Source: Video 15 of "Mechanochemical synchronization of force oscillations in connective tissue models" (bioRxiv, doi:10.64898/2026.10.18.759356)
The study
The authors embed spheroids of fibroblasts in 3D collagen gels, film them, and measure the forces that the cells exert on the surrounding matrix.

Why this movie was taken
It compares spheroids made from different numbers of primary human breast cancer-associated fibroblasts (no drug treatment is mentioned). Six columns, left to right: 2000, 4000, 8000, 16000, 32000 and 64000 cells. Top row: brightfield time-lapse of each spheroid (dark) in collagen; small beads in the gel serve to track matrix displacement. Bottom row: contractile pressure reconstructed from these displacements and averaged in 5° sectors around each spheroid, drawn as a polar plot. Each dot is presumably one sector and its distance from the centre the pressure; dashed red rings are labelled 250, 500, 750 and 1000 Pa. The dot colour scale is not explained. The printed clock runs from 00:00 to 10:00 (hours:minutes), about 1 min per file frame, but only about half the frames are distinct. Scale bar 500 µm.

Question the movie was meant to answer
How does contractile pressure vary over time and with direction around a spheroid, and does this depend on spheroid size?

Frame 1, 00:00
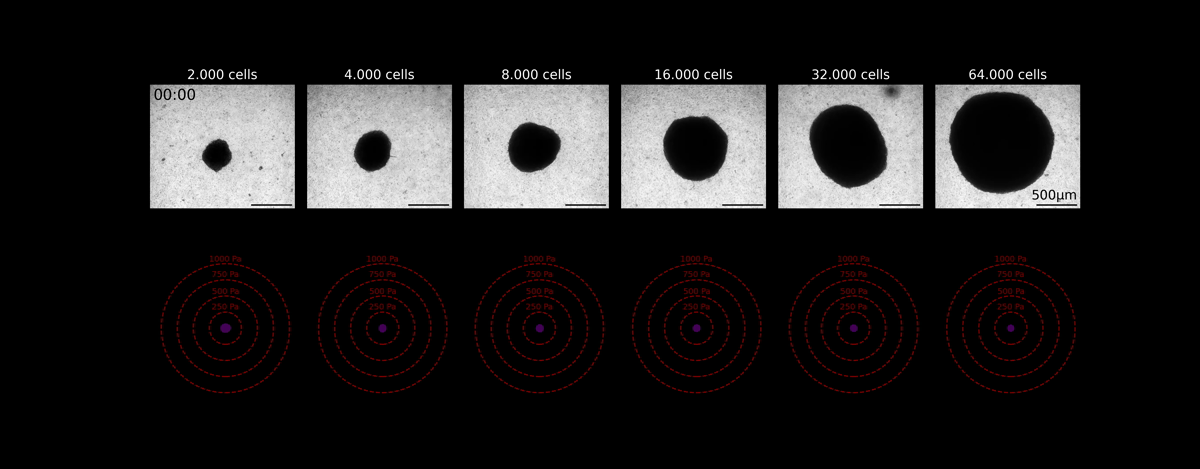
Each spheroid is a compact ball of primary breast cancer-associated fibroblasts, held together by cell-cell contacts and by matrix the cells have probably laid down themselves. In fibroblasts generally, myosin II pulls on actin bundles, and integrins pass that tension to collagen fibres. Cells at the rim can therefore haul the surrounding network inward, and the fibres carry the strain far into the gel. Beads in the gel report this movement, from which contractile pressure (force per area of spheroid surface) is calculated by direction. The experiment asks whether adding cells raises this pressure, or whether larger spheroids simply spread more total force over more surface, and whether the pull is even all around.

At 00:00 the spheroids are dense and mostly smooth-edged, with no obvious invading cells; one thin projection on the 4,000-cell spheroid could be a cell process. Diameters run from roughly 360 µm to 1.3 mm, about 45-fold in volume for 32-fold more cells, so the larger spheroids are probably packed somewhat more loosely. The 32,000-cell spheroid is visibly elongated, so shape might bias direction. Pressure sits near zero in every sector at all sizes. This probably marks the reference state from which displacement is counted, so it doesn't show that the cells are relaxed. The slightly wider cluster at 2,000 cells is too small to interpret.

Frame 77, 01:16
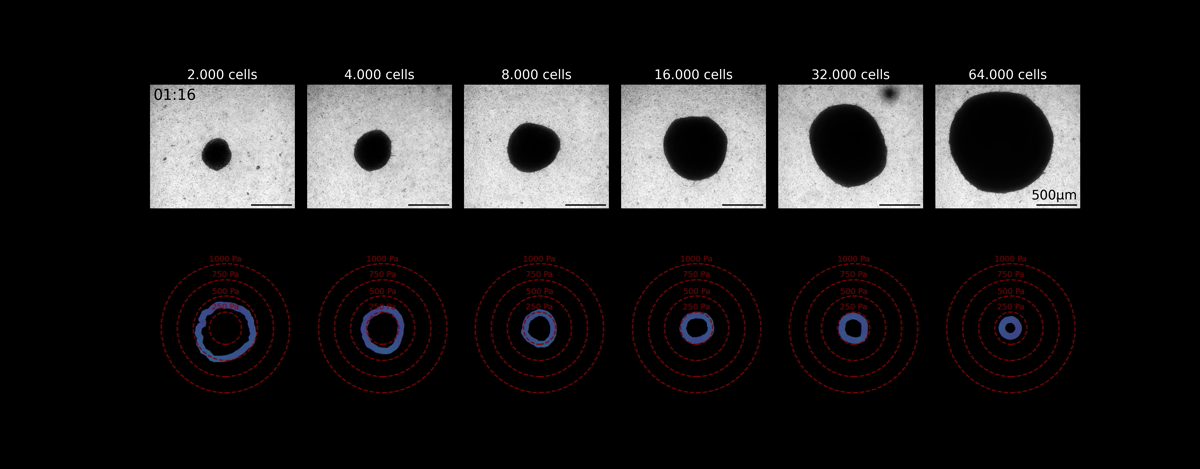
The fibroblasts build tension in the collagen from the start, and the smallest spheroid does so fastest. The 2,000-cell spheroid already pulls measurably within about 12 minutes and averages roughly 415 Pa by 01:16. Pressure falls with size, to about 130 Pa at 64,000 cells. None has levelled off, so rim cells are probably still engaging fibres and taking up network slack.

The rise is not smooth. At about 00:42 the 2,000-cell spheroid lets go of some 12% of its pressure within minutes and then regains it; the 4,000-cell one loses about 8% near 00:58, and the 16,000-cell one dips slightly. Each dip involves all directions, so the rim probably relaxes briefly as a unit.

Surface area grows about 13-fold from smallest to largest, but estimated total pull only about fourfold. Rim-cell number alone would give equal pressure at every size. Similar inward reeling of fibres fits better, because gel strain depends on displacement relative to spheroid size (PMC7192581).

The two smallest spheroids pull somewhat harder on one side; the elongated 32,000-cell one pulls only a few percent harder at the ends of its long axis. The smallest spheroid rounds slightly; no invading cells are visible, so measurable contraction precedes visible invasion.

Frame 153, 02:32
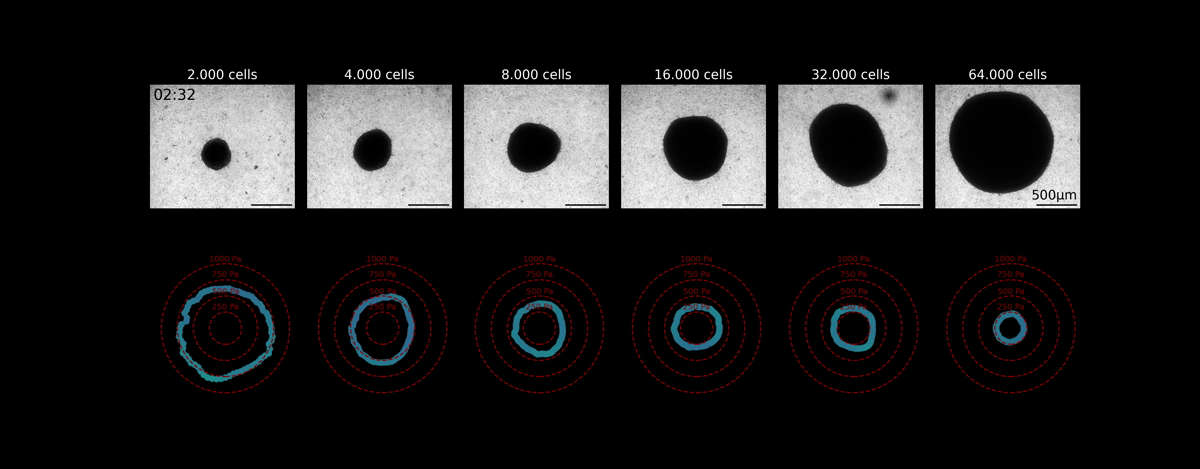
The fibroblasts keep tightening the collagen in all six spheroids, somewhat more slowly than in the first 76 minutes. Pressure reaches about 690 Pa at 2,000 cells and just over 200 Pa at 64,000. Each spheroid gains roughly 1.6- to 1.7-fold, so they seem to share one time course, scaled by size. Slower gain could mean that myosin is working against a stiffer network, since stretched collagen stiffens, but the movie can't separate this from changing cell activity.

Brief relaxations interrupt the build-up. The 2,000-cell spheroid loses about 9% near 01:56, the 4,000-cell one 5-6% near 01:56 and 02:22, and the 8,000-cell one about 5% twice; each recovers within about a quarter of an hour. The two largest only pause. Rim cells in a smaller spheroid apparently let go nearly together, which suggests that they are mechanically or chemically coupled.

The roughly 3.4-fold pressure range is close to the 3.6-fold diameter range. This supports similar inward reeling of fibres at each size, which strains the gel less around a larger sphere.

The 2,000-cell spheroid still pulls hardest on the same side, suggesting a lasting local difference in cells or matrix. Spheroid outlines barely change and no invading strands are visible.

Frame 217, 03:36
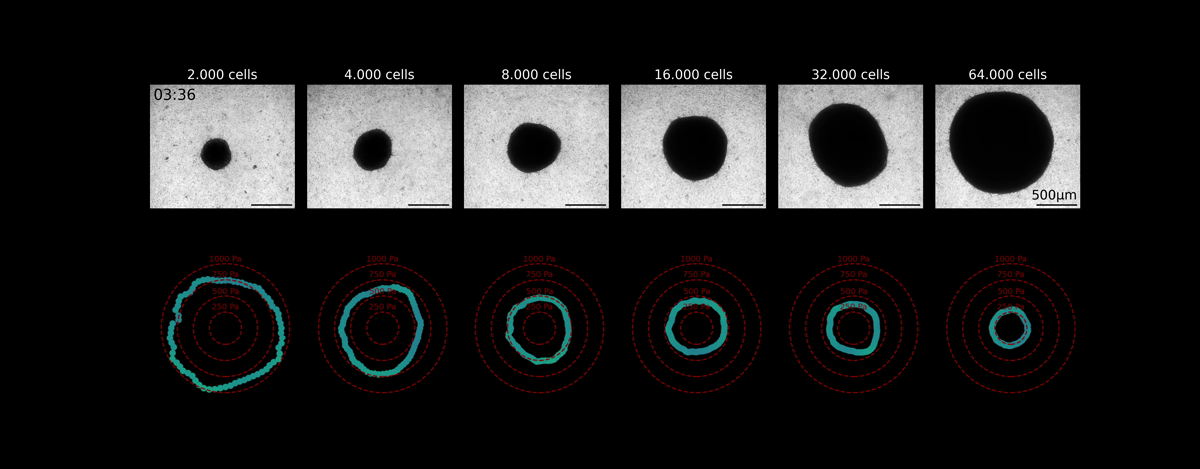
The fibroblasts keep loading the collagen, but tension builds more slowly. By 03:36 pressure averages about 850 Pa around the 2,000-cell spheroid and 275 Pa around the 64,000-cell one, gains of about 1.2- to 1.35-fold. The shared slowing supports one time course and makes exhaustion specific to large spheroids unlikely. Probably rim cells pull more slowly as resistance grows, though none has reached a plateau.

The relaxations continue and reach larger spheroids. Around 03:10 the 2,000-, 8,000- and 16,000-cell spheroids lose about 7, 4 and 4%, and the 32,000-cell one loses about 2% near 02:56 and 03:30. The 64,000-cell one slows without a clear net fall. Larger spheroids therefore lose a smaller share of their pressure, either because fewer of their rim cells let go together or because each lets go less.

The range across sizes is now about threefold, a little less than the diameter range, so rim cells of the larger spheroids may draw fibres in somewhat further.

The 2,000-cell spheroid keeps its stronger side and a sharp dip in one direction, which could be a local matrix or tracking irregularity rather than weaker cells. The 16,000-cell spheroid has one side about 10% weaker. No invading strands are evident.

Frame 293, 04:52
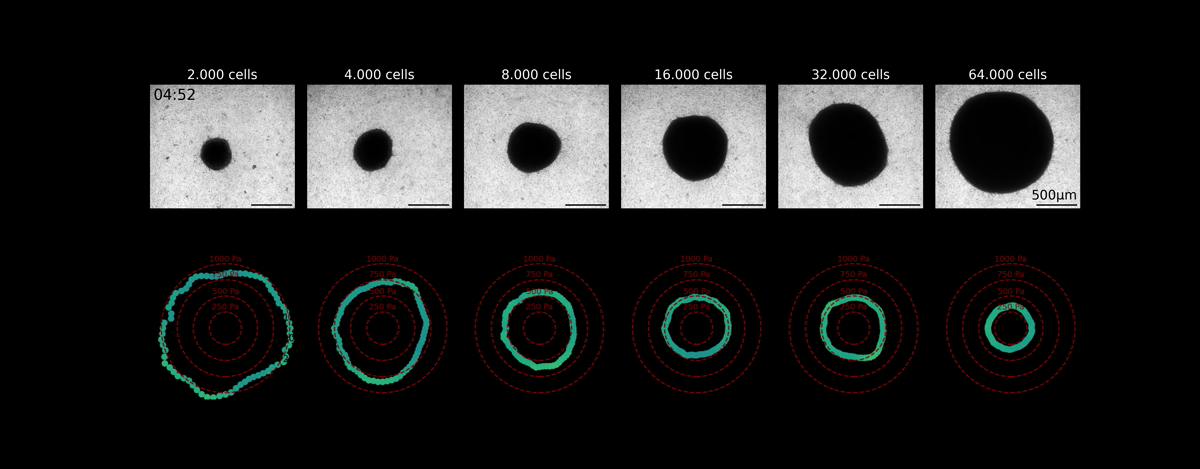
The fibroblasts keep tightening the collagen, but progressively more slowly. Over 76 minutes pressure rises only about 1.1- to 1.2-fold at every size, to roughly 955 Pa around 2,000 cells and 335 Pa around 64,000. Tension still accumulates overall, so rim cells are probably approaching a balance between myosin pull and matrix resistance rather than having reached it. Collagen that yields under load could also limit the rise.

On this slow rise the spheroids now pulse repeatedly. The 2,000- to 16,000-cell spheroids relax every 20-30 minutes or so, by up to 7% at 2,000 cells and about 3% at 16,000, and recover within minutes. Pressure falls all around the rim together, and different spheroids pulse at different times. This points to coordinated, cell-driven relaxation in each spheroid rather than a shared disturbance.

The 2,000-cell spheroid keeps its strong side, now close to 1,100 Pa at its peak, while its sharp dip has become relatively shallower. The 32,000-cell spheroid pulls up to about 10% above its mean toward one end of its long axis and about 5% above it toward the other. Its elongation, or the spherical geometry assumed in such reconstructions (PMC7192581), could contribute. No invading strands are evident.

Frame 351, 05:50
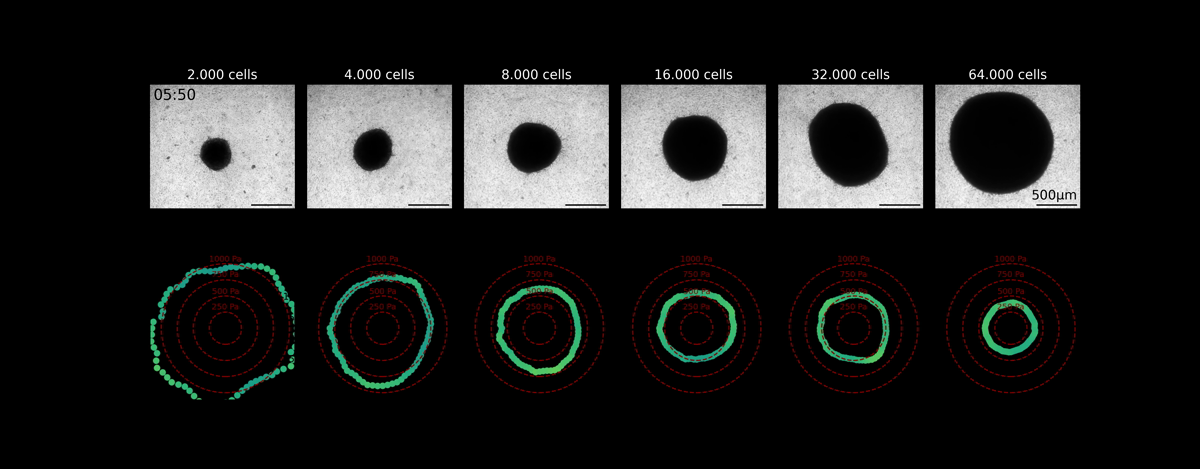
The fibroblasts keep adding tension to the collagen, and the rise no longer slows clearly. In 58 minutes average pressure grows about 1.1-fold, to roughly 1,050 Pa or more around 2,000 cells (some sectors now exceed the plot) and 375 Pa around 64,000. This weakens the idea that rim cells were close to balancing matrix resistance. Probably myosin is still drawing fibres inward, or the cells are gripping more of them.

Pulses ride on this rise. The 2,000- and 4,000-cell spheroids each relax two or three times by 5-7%, the 8,000-cell one by about 5%. Each fall takes about six minutes and hits all directions together, followed by recovery beyond the earlier peak. A companion film of the 4,000-cell spheroid shows the gel moving outward at each fall, so these are real matrix recoil. Brief loss of myosin tension around the whole rim is the likely cause, but no marker reports it. In the two largest spheroids the beat quickens to about 15 minutes while its depth shrinks to 1-2% or less.

The 16,000- and 32,000-cell spheroids pull almost equally, near 530 Pa, so diameter alone doesn't set pressure. Short fine projections begin to fringe the 8,000-cell spheroid, without clear invasion.

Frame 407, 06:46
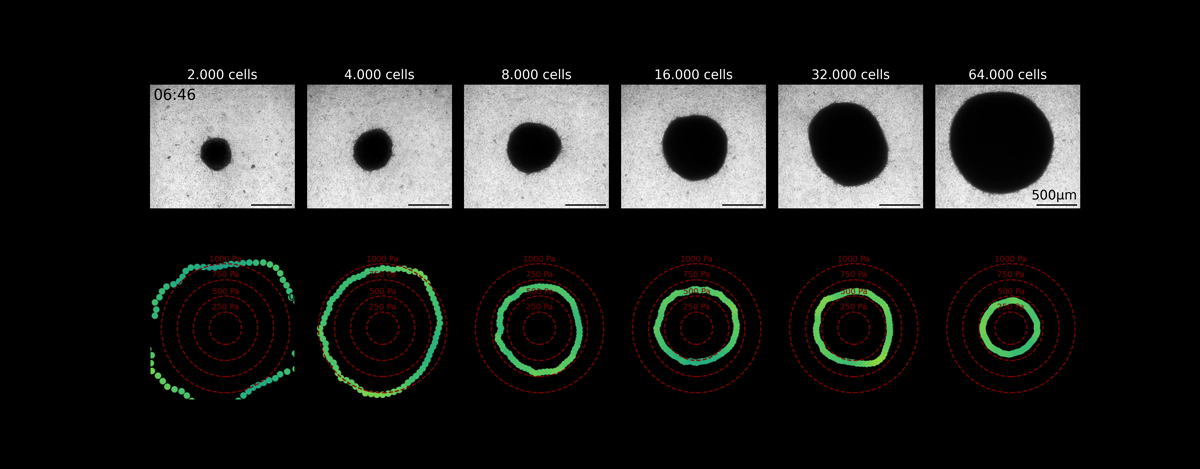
The fibroblasts still add tension to the collagen, slowly. Over 56 minutes average pressure rises about 1.1-fold around 16,000 and 32,000 cells, to roughly 590 and 575 Pa, and about as much around 64,000, to 410 Pa. Rim cells there probably keep drawing in fibres, although gripping more of them would look the same.

The smaller spheroids show the rise as a series of rhythmic pulses. The 4,000-cell spheroid relaxes near 06:04 and 06:28 by about 6%, and the 8,000-cell one near 05:50, 06:12 and 06:36 by 5-6%. Because the spheroids stand at different phases of their pulses, comparing two single moments misjudges the trend: the 4,000-cell climb from 800 to 940 Pa starts in a dip. The 16,000-cell spheroid dips about 2% every 20 minutes or so, and the two largest more often and more faintly. Such regular falls and recoveries suggest alternating contraction and relaxation. Models with stretch-triggered contraction followed by a refractory phase produce such pulses (PMC12395394), but no signal here identifies the mechanism.

More sectors of the 2,000-cell spheroid now exceed the plot, so its average can't be read. The 32,000-cell spheroid keeps its stronger direction. Outlines remain stable, with a faint fringe of short projections but no clear invading strands.

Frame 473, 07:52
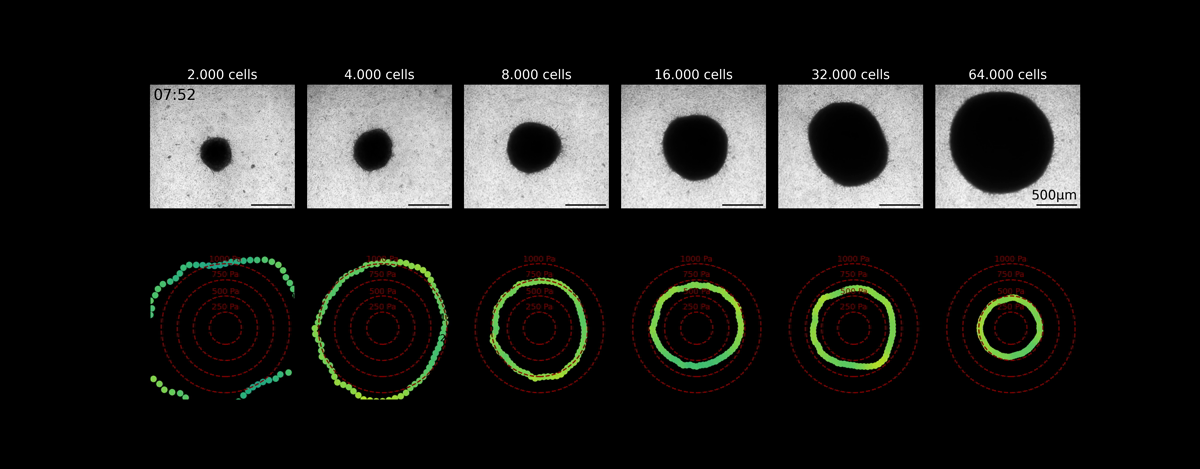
The fibroblasts are still loading the collagen, with no plateau after nearly eight hours. In 66 minutes average pressure rises roughly 1.1-fold at every readable size, to about 1,020 Pa around 4,000 cells, 725 around 8,000, 655 around 16,000, 620 around 32,000 and 450 around 64,000. These similar proportional gains argue against large spheroids steadily catching up.

Each spheroid keeps its own beat. The 4,000-cell one relaxes near 06:48, 07:04 and 07:28 by 4-6%, the 8,000-cell one about every 20 minutes by 5%, and the 16,000-cell one as often by only 2%, always all around the rim together. The 32,000- and 64,000-cell spheroids pulse about every 12 and 10 minutes, with much fainter changes in average pressure. In the largest, opposite sides are out of step by a few minutes, which suggests activity spreading around the rim rather than a unified pull and partly explains the faint average.

Directional differences persist as pressure grows: the 4,000-cell spheroid keeps its stronger side, the 16,000-cell one a side about 10% weaker. Local fibre or cell arrangements probably set these. Most 2,000-cell sectors are at or beyond the plot edge at times. Outlines do not shrink, so rim cells probably haul matrix inward without the whole ball compacting.

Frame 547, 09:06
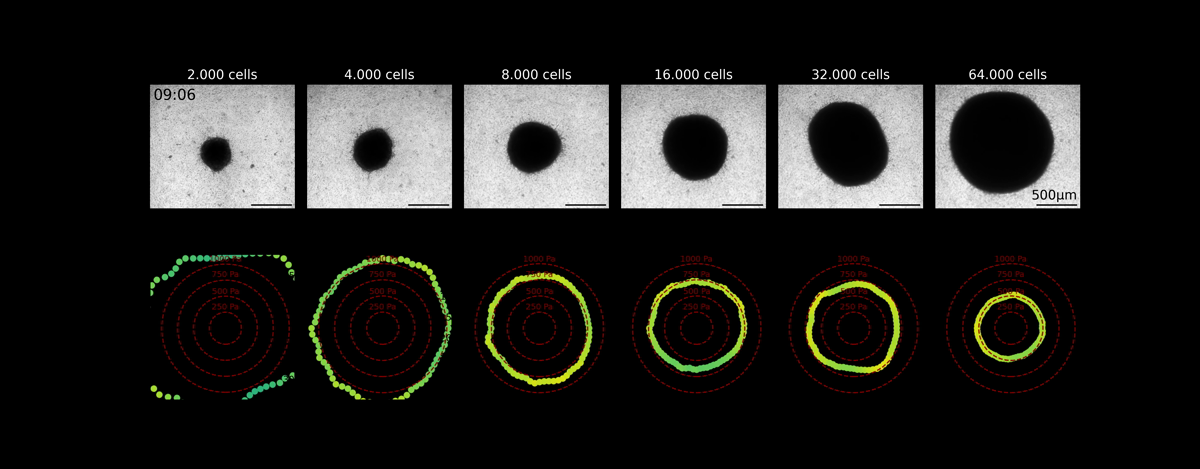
The fibroblasts continue to tighten the collagen after nine hours. Over 74 minutes average pressure rises about 1.1-fold, to roughly 705 Pa around 16,000 cells, 680 around 32,000 and 495 around 64,000. Rim cells must still be adding strain faster than the network can relax it.

Pulsing is strongest in the smaller spheroids. The 4,000-cell spheroid relaxes near 07:58, 08:26 and 08:56, losing 7-8% in about six minutes each time, and stands just past the last trough at about 1,060 Pa, a minimum because some sectors run off the plot. Its small net gain therefore reflects pulse phase, not levelling off. The 8,000-cell spheroid, at about 800 Pa, has recovered from its own relaxation near 08:48. Falls of 75-90 Pa at 4,000 cells are larger than the 20-40 Pa of its early hours, so the pulses have grown along with the baseline. The two largest beat about every 12 and 10 minutes, with little change in average pressure.

Directional differences outlast these pulses: the 16,000-cell spheroid keeps its weaker side and the 32,000-cell one its stronger direction, as expected from lasting local differences. Fine short projections now fringe most spheroids, perhaps early protrusions or bundled fibres, without clear invasion.

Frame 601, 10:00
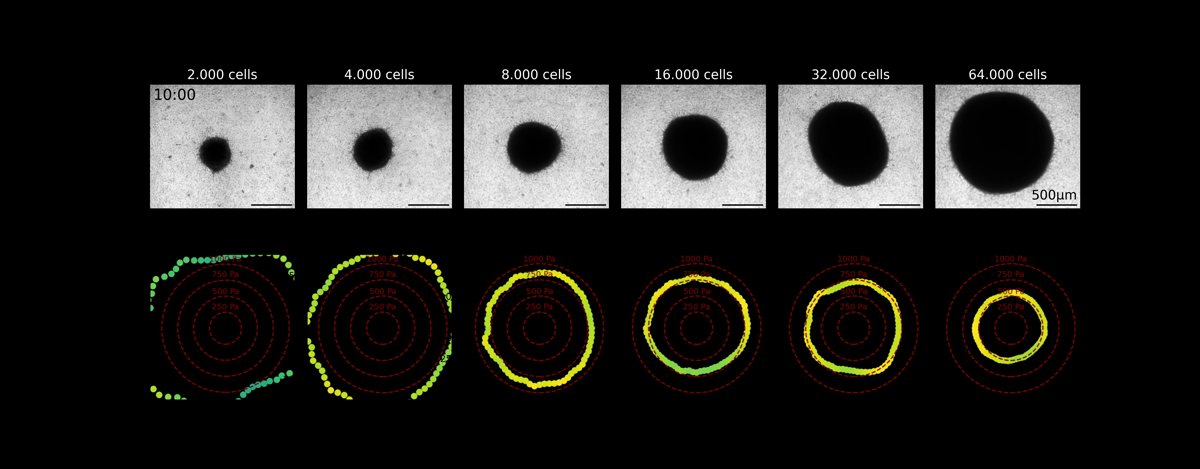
The fibroblasts are still tightening the collagen at ten hours, with no shared plateau. Over the last 54 minutes average pressure rises about 5-7%, to roughly 845 Pa around 8,000 cells, 755 around 16,000, 715 around 32,000 and 525 around 64,000. The 4,000-cell spheroid relaxes by about 6% from 09:24, just as the 8,000-cell one is climbing out of its own fall at 09:12, then recovers beyond the plot in many sectors. Such independent timing fits a rhythm generated within each spheroid. The 2,000-cell average remains unreadable, though its visible sectors fall together near 09:22 and 09:52.

Pressure varies moderately with direction: the 16,000-cell spheroid keeps a side about 10% below its mean and the 32,000-cell one a slightly stronger direction, probably through local cell or fibre differences.

Smaller spheroids pull harder per area. Between 4,000 and 64,000 cells pressure drops at least 2.2-fold while surface area grows about sevenfold, so total pull rises at most about 3.3-fold for 16-fold more cells. That is less than even a rim of equally strong cells would give, and fits similar inward reeling of fibres at each size, though each size is one spheroid. Outlines do not shrink, and a fine fringe persists without clear invasion.

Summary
Cancer-associated fibroblasts pull collagen inward, probably as myosin tension passes through integrins of rim cells to fibres, and the network carries that strain outward to the tracked beads. Pressure starts near zero at 00:00, the probable reference state, and builds at every size. By 02:32 it averages about 690 Pa around 2,000 cells and just over 200 around 64,000. The gain then slows, as expected if cells work against a stiffening network, but no shared plateau follows. On this rise the spheroids pulse: pressure falls within about six minutes, recovers and climbs further. The first dips come within the first hour, and repeated pulses are clear from about 04:00. At 10:00 pressure is about 845 Pa around 8,000 cells, 755 around 16,000, 715 around 32,000 and 525 around 64,000; plots of the smallest are clipped. Outlines do not shrink and no clear invasion appears, so the fibroblasts strain the surrounding matrix well before they visibly enter it.

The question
The movie answers most of it. Pressure rises for ten hours, fast and then more slowly, with rhythmic relaxations at every size. Smaller spheroids exert higher pressure and pulse more deeply: falls reach 6-9% at 2,000 and 4,000 cells, about 5% at 8,000, 2-4% at 16,000 and 1-2% at 32,000. After 05:00 the beat comes about every 22-25 minutes up to 16,000 cells, but every 12 or so at 32,000 and 10-12 at 64,000, where the average mostly just slows. Up to 16,000 cells all readable directions rise and fall together; at 64,000 opposite sides differ by about three minutes. Moderate directional differences persist at all sizes. The 16,000- and 32,000-cell spheroids differ by about 10% or less throughout. From 8,000 to 64,000 cells pressure falls about 1.6-fold while area grows about fourfold, so estimated total pull rises only about 2.6-fold. One spheroid per size and clipped plots limit the answer.

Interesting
First, the pulses are coordinated across a whole rim. They are unshared between spheroids, and beads in a companion film of four of these spheroids move in step with them, so I'm confident they are real. In another companion film, a spheroid in alginate-based gel, which lacks collagen's strong strain-stiffening, shows no comparable late rhythm. A tension-triggered contraction with a refractory phase could produce this (PMC12395394), but the cause is not shown here. Calcium and myosin-activity reporters filmed with bead tracking, and blocking gap junctions or integrin signalling, could test it.

Second, the largest spheroids beat faster but more faintly. Activity may travel around their rims, or start at several sites, so that local pulls partly cancel in the average. I'm fairly confident in the faster beat and the lag, less in the cause. Local laser ablation of the rim, with sector-by-sector timing in replicates, could test this.

Third, estimated pull per cell falls about threefold from 8,000 to 64,000 cells, more than a shrinking share of rim cells alone predicts. Similar fibre reeling at every size, looser packing or a starved core could contribute. Hypoxia and phospho-myosin staining of sections would help. Short projections fringe some spheroids from about 05:50; the companion film shows longer strands by 20 hours, so many may be early protrusions. Live actin imaging would tell.

